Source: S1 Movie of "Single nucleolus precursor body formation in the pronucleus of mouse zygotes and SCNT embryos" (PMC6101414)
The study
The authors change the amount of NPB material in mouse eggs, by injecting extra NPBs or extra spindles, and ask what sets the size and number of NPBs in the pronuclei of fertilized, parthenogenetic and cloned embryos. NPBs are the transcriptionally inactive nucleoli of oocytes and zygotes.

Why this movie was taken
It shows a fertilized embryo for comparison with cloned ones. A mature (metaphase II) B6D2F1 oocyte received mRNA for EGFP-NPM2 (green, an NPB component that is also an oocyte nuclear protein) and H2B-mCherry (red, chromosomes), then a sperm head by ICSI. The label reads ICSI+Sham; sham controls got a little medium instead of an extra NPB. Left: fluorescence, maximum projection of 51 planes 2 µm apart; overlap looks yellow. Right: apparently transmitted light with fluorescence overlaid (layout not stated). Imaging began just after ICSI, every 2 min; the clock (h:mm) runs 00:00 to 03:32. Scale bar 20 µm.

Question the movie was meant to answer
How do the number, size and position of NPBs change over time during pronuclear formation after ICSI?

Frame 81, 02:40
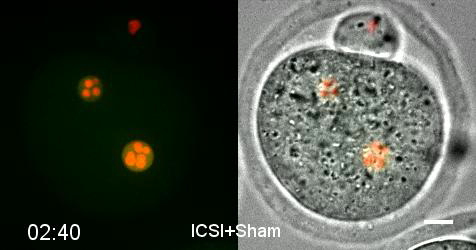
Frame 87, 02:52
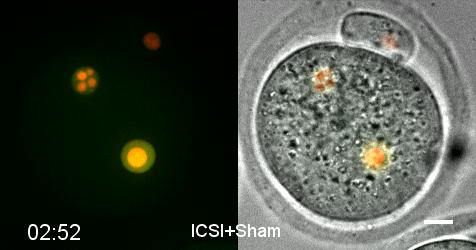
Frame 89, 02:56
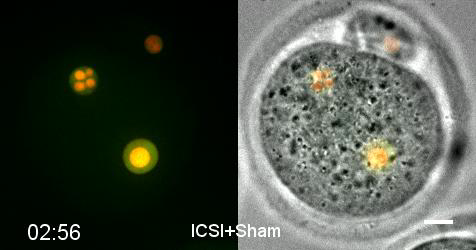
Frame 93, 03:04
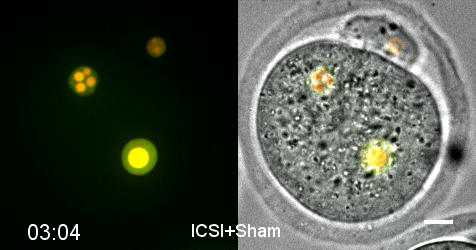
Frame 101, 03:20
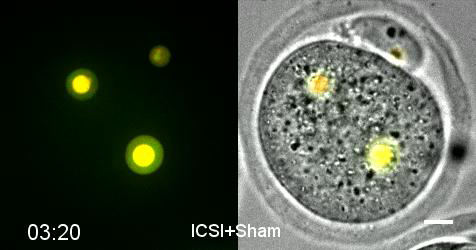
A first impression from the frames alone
The second polar body builds an importing nucleus whose foci differ in composition from pronuclear NPBs. Seen: the polar body chromatin changes from a condensed strip to a round nucleus from about 02:40, gains EGFP-NPM2, and shows one or two NPM2-rich foci from about 03:06 (two clear at 03:18 to 03:28). These foci are relatively NPM2-rich within a relatively H2B-rich nucleoplasm. Pronuclear bodies start the other way round: strongly H2B-mCherry-rich, with NPM2 becoming prominent only later. Inference: the polar body may have inherited a small share of maternal NPB material and made tiny NPBs from it. Early H2B loading would then not be an obligatory step, but would depend on how much free histone and NPM2 the compartment holds. This gives a natural low-dose test of how NPB size and number scale with the supply of material. NPB identity is unproven, because overexpressed NPM2 could form foci without true NPB material.

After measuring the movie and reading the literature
Second polar body nucleus forms NPB-like bodies
In one mouse egg (1 of 1 that could be examined), the nucleus of the discarded second polar body swells, takes up NPM2 and forms one or two small bodies that hold histone as well as NPM2 and become relatively NPM2-rich only at the end.

What cannot be tested comes first: this is one polar body in one embryo, no polar body nucleus appears in S2, and nothing here shows that its foci are true nucleolus precursor bodies.

What is seen is clear. The second polar body's condensed chromatin carries no EGFP-NPM2 above background until frame 80. Its nucleus then rounds, grows and fills with NPM2, starting at about 02:40, roughly 25 minutes after the pronuclei. From about 03:00 small foci stand out, two at 03:18, 03:24 and 03:28. Green peaks exceed the nuclear median in 15 of 15 frames from 93 to 107.

The claimed reversal of composition is largely not supported. The foci are bright in histone too. In frames 89-97 their NPM2/histone enrichment is at or below 1 (8 of 9 frames below), close to the female pronucleus once that is shrunk to the same size. Only from frame 98 does it exceed 1 (10 of 10 frames, up to 1.31). Going from histone-rich to NPM2-rich is what the female pronucleus and the sham clone also do. The NPB-injected clone does not show it, and the polar body's own first frames (83-88) are too faint in green to read and nominally point the other way.

A late difference survives: in the two least clipped frames the polar body foci read 0.7-0.8 and the female body about 1.4 in excess red over green, and blurring does not remove it. Unknown gamma, clipping and compression make its size uncertain.

I think the foci are ordinary small NPB-like bodies (about 60%). Chromatin clumps, possibly coated with NPM2, are the main rival: chromocenters are known in polar bodies (PMC7348780), and the main red lump at frames 85-86 keeps its place until frame 95. Overexpressed NPM2 could also make foci by itself. Autofluorescence is excluded: neighbouring dark granules stay near background in 25 of 25 frames. Transmitted light does not decide.

Focus volume is about 3% of the total in the three nuclei, near the polar body's rough share of the egg. That fits the source's limiting-supply rule, shown for one to four pronuclei, but does not test it.

The bodies are visible in Fig 3B and not discussed in the passages read. PMC9337984 reports transcription and translation in this polar body, without NPBs in the matched passages. PMC6139372 could not be opened. Verdict: real, pictured but undiscussed, a probable new example of a known process.

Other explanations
1) Chromatin clumps (chromocenters), perhaps coated by NPM2: about 25%. For: a review says chromocenters before the late two-cell stage are found in polar bodies and only rarely in pronuclei (PMC7348780); red lumps at f83-86 precede NPM2 foci and the main one keeps its position. Against: late NPM2 enrichment (2.3-fold) exceeds H2B enrichment (1.8-fold), so they do not keep the nucleus's overall NPM2/H2B ratio; at f87 the lumps almost even out.
2) Foci of overexpressed NPM2 without native NPB material: about 12%. For: the source states that NPM2 alone can reconstitute NPBs. Against: untested here.
3) Autofluorescent granule over the nucleus: about 3%. Tested: dark PB granules outside the nucleus read red 0-2.8 and green 5-9, against 4-7 green in nearby cytoplasm, in 25 of 25 frames, far below foci (green about 150).
4) Display, clipping or codec artefact, for the late NPM2 bias and its gap from the female body only: about 25%. For: blocky G/R maps, unknown gamma and contrast, clipped pronuclei. Against: PB unclipped, 10 of 10 late frames agree.
5) Optical dilution of small foci: it lifts the female double ratio from about 0.73 to 0.88, so it explains the apparent gap at f89-97; it does not explain values above 1 at f98-107.

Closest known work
Nearest opened: PMC6101414 (source): the same polar body nucleus is pictured and the rule that NPB material limits NPB size and number is shown in pronuclei. Left as new: only that the polar body nucleus also makes NPM2 bodies, how their composition changes, and their rough volume share.
PMC9337984 (opened, passages): mouse second polar body is active in translation and transcription at the one-cell stage; no NPB or NPM2 in the matched passages.
PMC7348780 (opened, passages): chromocenters in polar bodies; supports rival 1; no NPM2 bodies in polar bodies in matched passages.
PMC7162913 (opened, passages): live H2B imaging of second polar body formation; no nucleolar match.
PMC11065130 (opened, passages): review of NPM2 and NPBs; no polar body match.
PMC5440048 (opened, passages): eGFP-H2B in pronuclei; no polar body match. PMC10817635 (opened): no polar body match.
PMC4997359 (abstract opening only): nucleoplasmin binds H2A-H2B.
PMC6139372 (tried, not in the open collection): NPM2 reconstitution of the oocyte nucleolus; may contain relevant images, so absence in print is not established.

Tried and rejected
Colour alone as composition: rejected, pronuclear foci are clipped; used excess over nucleoplasm. 'PB foci are histone-first from the start': dropped, unreadable at f83-88. Autofluorescent granules: tested, rejected. Red leaking into green: PB green stays at background while red is bright at f60-80, rejected. Transmitted light as identity test: sign flips. Comparison by nuclear age: late pronuclei clipped. Automatic egg diameter failed. Search for a polar body in S2: none.

